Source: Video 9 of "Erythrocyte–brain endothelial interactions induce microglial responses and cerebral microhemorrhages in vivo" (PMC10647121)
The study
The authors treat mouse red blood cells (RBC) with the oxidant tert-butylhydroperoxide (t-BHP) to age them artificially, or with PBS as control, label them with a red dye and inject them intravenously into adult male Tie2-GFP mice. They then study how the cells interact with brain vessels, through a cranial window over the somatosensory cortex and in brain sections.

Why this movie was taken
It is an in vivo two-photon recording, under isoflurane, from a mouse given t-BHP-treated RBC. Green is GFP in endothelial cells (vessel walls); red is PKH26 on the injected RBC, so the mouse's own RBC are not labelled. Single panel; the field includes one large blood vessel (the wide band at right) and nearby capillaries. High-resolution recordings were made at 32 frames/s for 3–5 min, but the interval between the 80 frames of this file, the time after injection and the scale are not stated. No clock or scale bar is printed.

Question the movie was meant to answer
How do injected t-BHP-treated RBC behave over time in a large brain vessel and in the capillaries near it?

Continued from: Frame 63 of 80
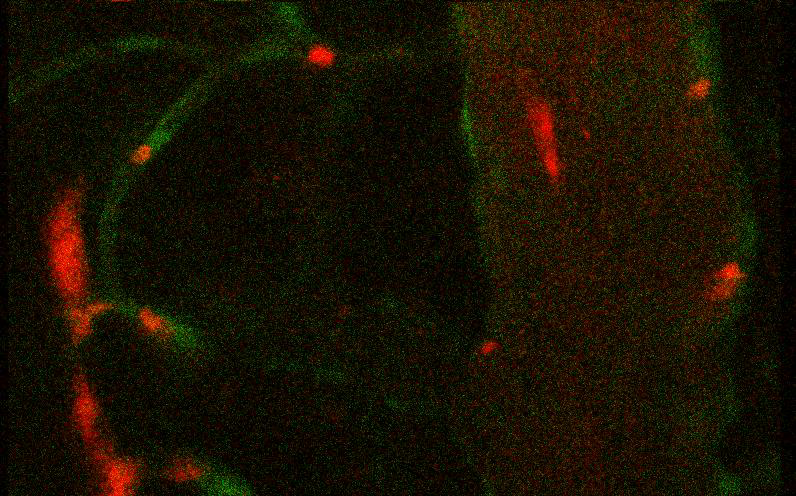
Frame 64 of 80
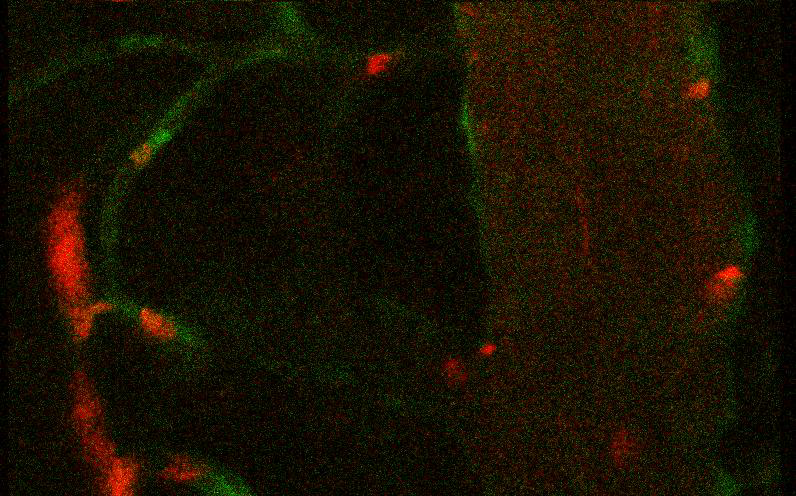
The labelled cell that reached the capillary fork has probably moved on: one frame later, a similarly bright, compact PKH26 body lies two to three of its own diameters farther along the thin segment toward the large vessel, and the fork is empty. If it is the same cell, it neither lodged nor was lost at once, so this segment is perfused and slow enough to follow. A cell took the same route in the same direction at frames 16 to 17. The segment therefore seems to drain toward the large vessel, hinting at a venule, although their junction is unseen and a second cell is possible.

The large vessel cleared its tapered body, leaving a faint streak and a diffuse body downstream or at another depth. The cell on the capillary-side wall barely advances, pausing again where a wider side branch, faintly outlined by GFP, opens into the large vessel. A dim body newly appears beside it, inside the mouth of that branch rather than on the large vessel's wall; it may be entering or leaving through the branch. The lower far-wall attachment again separates into a bright cap and dim lumenward part, still rocking in place. The packed columns and lodged capillary bodies stay arrested, despite transit nearby.

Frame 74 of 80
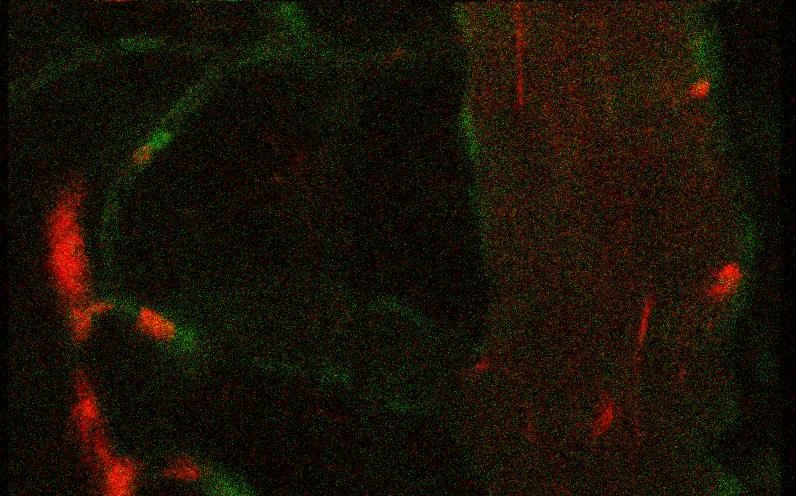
The labelled cell in the thin segment probably drained into the large vessel. It advanced about three more of its own diameters in one frame to the large vessel's edge, then barely moved in the next and became drawn out along the segment, as if held up or squeezed near its opening. It then disappeared from the segment while small PKH26 spots lay briefly just inside that edge and farther along the capillary-side wall. This strengthens the idea that the large vessel is a vein or venule, though passage above or below it remains possible.

The cell on the capillary-side wall covered little more than one diameter in its usual direction, at less than half its earlier average pace. It is now at the side-branch opening, where shear is probably disturbed. It dimmed sharply and brightened again almost in place while the far-wall cells stayed bright, so turning, or following the rim of the opening out of plane, fits better than loss. The dim body in the branch mouth was gone at once.

Mostly dim bodies crossed the lumen; a broad one passed close to the capillary-side wall at frame 73 without being captured, and two thin streaks and a tilted body now share the lumen. Both far-wall attachments hold, the lower one briefly splitting into two parts and rejoining. The packed columns and lodged bodies have not advanced, so transit and arrest coexist in neighbouring branches.

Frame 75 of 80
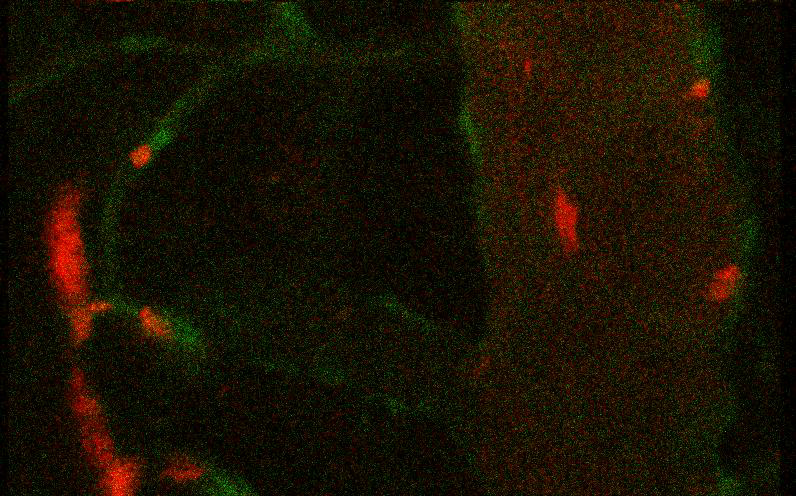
Flow in the large vessel has again replaced its free labelled cells within one frame, while the attached cells stay behind. Both thin streaks and the tilted body are gone, so none was captured. A broad, tapered PKH26 body now lies midstream, several times wider than those streaks. Smear along the flow could lengthen it but would not readily widen it, so a small aggregate or adjoining cells is more likely, though a cell blurred by depth remains possible.

The cell on the capillary-side wall makes almost no headway and becomes dim and drawn out at the side-branch opening. In the capillaries, the upper lodged body brightens strongly and the lower one dims, both without advancing, while the columns keep their brightness. Opposite changes beside steady neighbours fit cells turning or wobbling in place better than a focus shift, loss of dye or detachment. Both far-wall attachments hold, the lower one's two parts drawing together as it rocks.

The packed columns remain arrested. The faint PKH26 spot in the thin upper segment dims, but it has kept its place since the first frame, so its dimming is no evidence of transit.

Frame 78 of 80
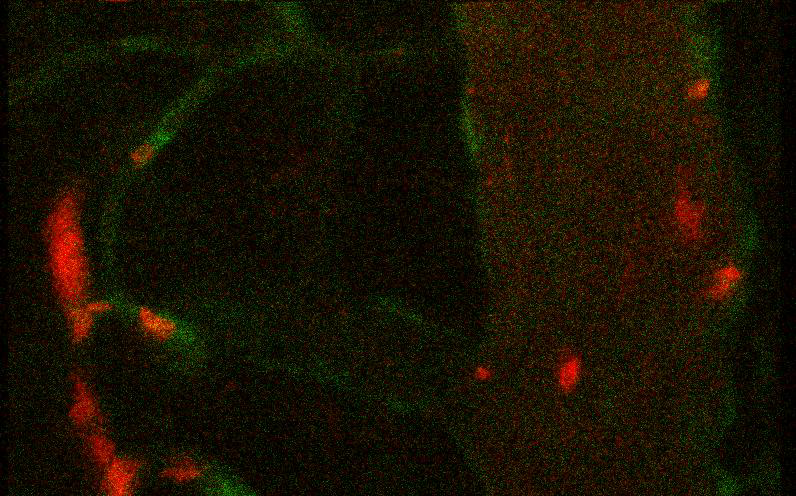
The cell on the capillary-side wall has resumed its slow translocation. It advances about two-thirds of its own diameter in the usual direction, with the largest step last, as it becomes bright and compact again. Its dim, drawn-out look at frame 75 was therefore a turn or focus change, not loss. Over the same interval flow removes a thin streak, leaves a brief lull and then brings a compact midstream body and a broad, diffuse one near the lower far-wall attachment. Whether the diffuse body is captured is untested; a small body beside the upper attachment was not. Both attachments hold, the lower one's cap and lumenward part opening and closing on its anchor.

The faint PKH26 spot in the thin segment toward the large vessel is still in the place it has held since the first frame, and it coincides with endothelial GFP signal. It is more likely a fixed remnant or autofluorescence at the wall than a cell slowed in transit, and cells passed that point while it stayed. The lodged capillary bodies reverse their brightness changes in place while the packed columns stay steady and arrested, which fits turning rather than focus.

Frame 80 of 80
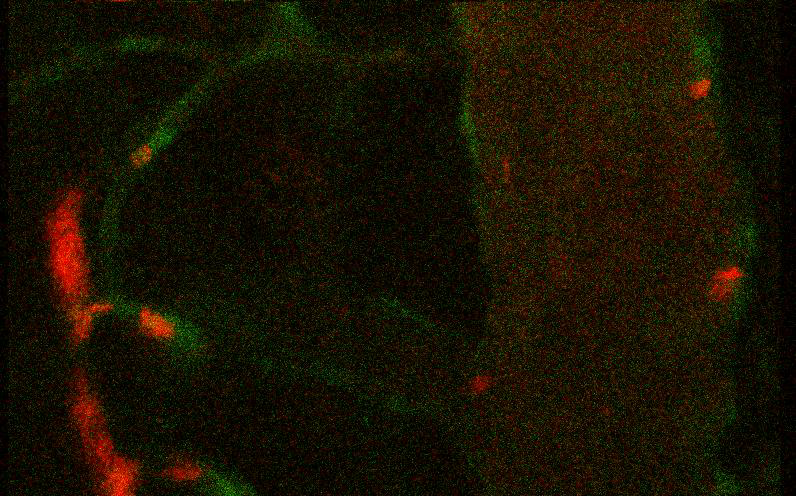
The large vessel ends the movie still sorting its labelled cells. Flow removed the compact midstream body and the diffuse body near the lower far-wall attachment within one frame, so neither was captured, and only faint traces follow. The cell on the capillary-side wall takes a small step and then one about twice as large in the usual direction, together nearly one diameter, becoming dimmer and broader at the side-branch opening, so its uneven translocation continues. Both far-wall attachments hold, the lower one still rocking beneath its bright cap.

The faint PKH26 spot in the thin segment stays in place, as it has since the first frame, so it says nothing about flow there. The packed columns and lodged capillary bodies have not advanced.

Overall, most labelled cells in the large vessel pass freely, a few bind or creep along its endothelium, and capillaries show arrest that lasts the whole recording beside occasional transit. Stiffness, phosphatidylserine-mediated adhesion or both could explain this, but without PBS-treated cells this movie cannot attribute it to oxidation.

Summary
Flow in the large vessel carries labelled red cells past an endothelium that holds only a few, while narrow capillaries retain others. Interval and scale are not given, so times are frame numbers.

From frames 1 to 80, two far-wall cells or clusters stayed attached; the lower one repeatedly changed outline around its wall-side portion. A third cell crept along the capillary-side wall, always in one direction and with pauses, covering roughly 20 to 25 of its own diameters, and slowed where a side branch opens. Short-lived bonds that re-form under shear could explain this. Free cells usually vanished within one frame (streaks at frame 21, two bodies at 51, a tapered body at 63), in numbers that fit chance arrival rather than bursts.

In the capillaries, packed columns and single lodged bodies kept their places throughout. Single lodged bodies flickered from frame to frame while the columns stayed steady, so they were probably turning in place. A small shift of the whole bed at frames 51–52 left slight, lasting brightness changes. Labelled cells moved through the thin segment toward the large vessel at frames 16–17 and 63–66, so at least one nearby path seemed perfused.

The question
The movie answers this partly. In the large vessel, most labelled cells pass freely, two cells or clusters stay at the wall and one translocates slowly along it (compare frames 1, 21, 51, 63 and 80). In nearby capillaries, several bodies and two packed columns remain lodged in all these frames, while frames 16–17 and 63–66 probably show transit in a neighbouring branch.

The behaviour is clear; its cause is not. Stiffness, adhesion or both could hold the cells, unlabelled cells and plasma flow are unseen, and without PBS-treated cells nothing can be attributed to oxidation. In the paper's PBS movie (Video 1), two labelled cells sat at a capillary junction for about 41 and 60 of 80 frames before leaving, so a stall of this kind alone does not mark treated cells. Arrest began before frame 1, and its real duration is unknown: if these frames were taken consecutively at 32 per second, the whole file spans only about 2.5 s.

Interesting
1. The wall cell creeps much more slowly than free cells, and after frame 63 it advanced about half as far per frame, at the mouth of a faint side branch. Weak, renewing bonds could cause the creep, and disturbed shear at the opening the slowing. I am confident of the translocation, but not of the mechanism or the cell's identity. It is only a little over half as wide as a labelled cell in transit, which argues against a leukocyte unless only engulfed PKH26 is visible. Leukocyte labelling, plasma-dye flow mapping and phosphatidylserine blockade would test this; in culture, annexin-V masking cut adhesion of t-BHP-treated cells to brain endothelium by 78% [PMC8365766].

2. The packed columns show little GFP outline, and the upper one is about one and a half times as wide as the capillary beside it. Probably many cells fill one vessel, but weak GFP, another depth, or uptake by or passage through the wall are possible. Confidence in persistence is high, in location low. Z-stacks with plasma dye, then basement-membrane staining or electron microscopy, would locate them.

3. Arrest and probable transit occur in neighbouring branches. Two transits took the same route toward the large vessel, which suggests a draining vein or venule. Plugs might divert flow into such open paths; this is speculative. Plasma-dye line scans before and after injecting treated or PBS cells would test it.

